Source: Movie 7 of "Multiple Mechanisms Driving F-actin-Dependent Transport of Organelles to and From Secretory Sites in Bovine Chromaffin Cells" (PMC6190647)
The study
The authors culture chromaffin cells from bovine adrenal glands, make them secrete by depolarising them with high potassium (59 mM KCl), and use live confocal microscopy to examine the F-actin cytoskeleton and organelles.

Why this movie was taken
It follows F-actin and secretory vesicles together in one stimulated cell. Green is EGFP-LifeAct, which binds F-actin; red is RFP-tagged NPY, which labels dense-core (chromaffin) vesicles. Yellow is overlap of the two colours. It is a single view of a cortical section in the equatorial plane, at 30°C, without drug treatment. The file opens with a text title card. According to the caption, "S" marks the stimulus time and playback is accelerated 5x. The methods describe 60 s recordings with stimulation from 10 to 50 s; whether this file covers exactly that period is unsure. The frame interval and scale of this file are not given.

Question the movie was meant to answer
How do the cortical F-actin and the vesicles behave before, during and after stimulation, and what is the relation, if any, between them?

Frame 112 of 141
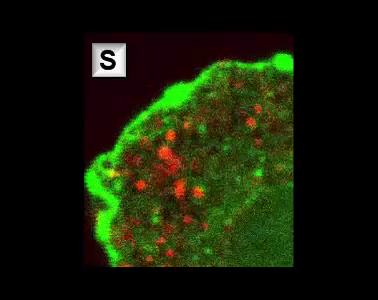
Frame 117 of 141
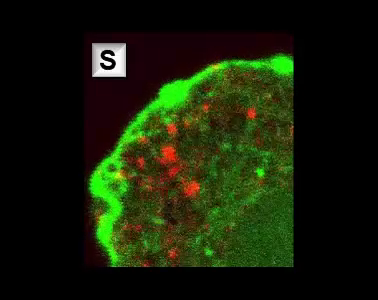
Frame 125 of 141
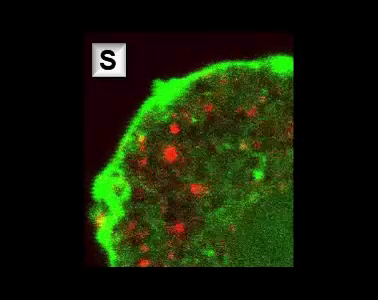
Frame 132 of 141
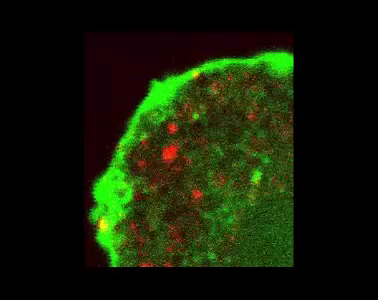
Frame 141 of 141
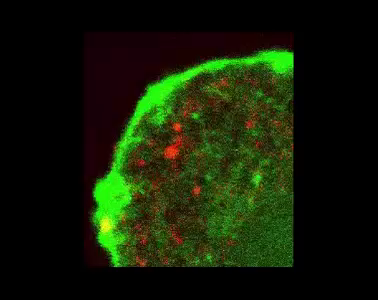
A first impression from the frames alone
Two F-actin-lined compartments form side by side inside the bulge, one becoming a ring that later closes. Seen: during "S" LifeAct opens into a small dark pocket (106-113). A second, larger compartment then appears beside it and is a clear ring about two vesicle spots wide by 117-125. Both lumens fill until only a slit remains at 137-141. Two compartments with different timing that keep closing as the knob retracts argue against simple thinning of the rim. Inference: this could be actin-coated bulk endocytosis or a fluid-filled fold, a bleb in which old and new cortex enclose a space, or a mesh cage contracted by myosin. Other work in chromaffin cells describes bulk endocytosis and actin around membrane invaginations, so the behaviour would be plausible. Note 4 and later notes leave the nature of the ring open; a tilted fold is still possible.

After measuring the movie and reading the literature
Paired actin-walled pockets form and shrink in knob
In one stimulated adrenal cell, two small actin-walled pockets appear next to each other in a bulge of the cell edge and shrink over about 30 frames (roughly 30 s), a paired version, seen once in six movies, of the actin rings the same paper already reports singly.

No test in this material can show what the pockets contain: there is no membrane or fluid dye, no z-stack and no unstimulated movie opened. What follows separates what is seen from that question.

The observation is real, as one event in 1 of 6 movies. After the title card there are 60 live frames with S on 40 of them, fitting about one frame per second. About 7-11 frames into S, the cortex above the knob thins and bulges outward, then rebuilds further out. By 108 a small pocket lies under it, lumen about 58-73 against a wall of 184-220. From about 113 a second, wider compartment is closed off beside it, with wall present on all sixteen measured directions by 117. The upper narrows from about 8.6 to 5.2 px and is nearly lost by 131; the lower narrows from about 10.2 to 7.5 px and is still faintly open at 141. Walls are clipped at the display ceiling, so the last stage is less certain.

The kind of structure is already in the source paper. The authors report "the appearance of rings" and show one with an attached vesicle. Rings or holes appear after S in 4 of 5 other movies opened, but clearly fill in only two of these (Videos 6 and 2); those in Videos 3 and 5 remain open. Video 4, with the non-phosphorylatable myosin chain, shows no new one, in a single cell. What is left as new is the pair: two neighbouring compartments narrowing at different times in one knob. I found no mention of it in the parts of the paper I read.

What they enclose is undecided. In Video 6 a dark hole of about 20 px or more precedes the strong wall, favouring a membrane-bound cavity there. Here no dark hole precedes the walls, and lumen green stays at or above mean cytosol; a nearby dim zone outside the cortex gains actin as a bleb would. That favours trapped cytosol. Against it, lumen red is below mean cytosol, and the holes are near the blur limit, where a model allows either. I give the two readings about 40% each and a folded cortex most of the rest.

So the observation and the argument against simple rim thinning stand. Bulk endocytosis, bleb partition and myosin contraction are all untested causes. The direct literature search did not run, so a closer published case may exist.

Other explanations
1) Actin-coated membrane cavity (bulk endocytosis, or a large post-fusion cavity), about 40%, level with reading A. For: in Video 6 a dark hole (lumen 24-36; cytosol mean about 79; darkest 1-5% about 22-40) exists at 100-103 before a strong wall; lumen red is low here. Against: a dark hole before the wall is seen clearly in 1 of 4 ring movies examined close up (Video 6; not in Videos 2, 3 or here); lumen green here is 58-122 against cytosol about 55. No dye or membrane marker.
The blur test does not decide. 2-D model, upper pocket, sigma 2-2.5 px: empty predicts 30-52, filled 77-93, observed 58-86; at sigma 3 an empty pocket reads 75. At sigma 1.5 filled predicts 64, which fits. Measured edge sigma 2.1-3.9 px. The lower lumen (99-122) is above both the empty and the 55-level filled predictions at every sigma, so out-of-plane wall signal or actin in the lumen is likely. The 3-D sphere model (wall 300) mostly predicts lumens far brighter than the upper pocket shows, so it fits a sphere of that wall strength poorly.
2) Tilted or folded cortex cut by the section, about 18%. For: the cortex visibly buckles beside the knob. Against: two closed holes with different timing. Not excludable without z.
3) Noise, compression or splice artefact, under 2%: gradual, no repeated frames among 82-141. Saturation may exaggerate late closure.
4) Simple thinning of the rim: not supported; a new inner wall is built and the knob brightens.
Contraction versus actin infilling as the cause of shrinkage is untested.

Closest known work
Nearest, and the only paper opened: PMC6190647 (the source). Same: stimulus-period peripheral F-actin ring with attached vesicle that fills, one shown in Additional Figure 2. Left as new: two adjacent compartments in one knob with staggered narrowing (1 event), and lumens less dark than in Movie 6.
Not opened, abstract opening only: PMC5013665, dynamic F-actin assembly merges omega-profiles in endocrine cells; PMC6023832, F-actin envelops endocytic vacuoles in pancreatic acinar cells; PMC8931529, review of actin in endocytosis including bulk; PMC4632591, bleb retraction by a reforming cortex.
Two final searches on actin rings in chromaffin-cell bulk endocytosis did not run (calls used up), so absence of a closer paper is not established.

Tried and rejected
Tested whether lumens exclude cytosol with Video 6 as positive control: clear exclusion there, undecided here in green. Blur models cannot separate empty from cytosol-filled. Red in the lumens is below mean cytosol, which goes against cytosolic contents; it is weak because the cytosol mean includes vesicles and no red reference inside the solid knob was measured. The Video 6 "outside" box overlapped the S icon and was discarded; trackers probably left the real hole in some frames (Video 6 at 98-99 and after about 132; upper pocket at 141). The fading NPY spot was not claimed as exocytosis: red falls across the whole movie (mean 55.7 to 38.0) and defocus is possible. Not run, and not runnable now: ring counts in unstimulated cells, the literature on bulk endocytosis, bleb measurement in the other movies. The first version leaned towards the cytosol reading and scored interpretation "partly supported"; the red values and the 1-of-6 count do not justify that.

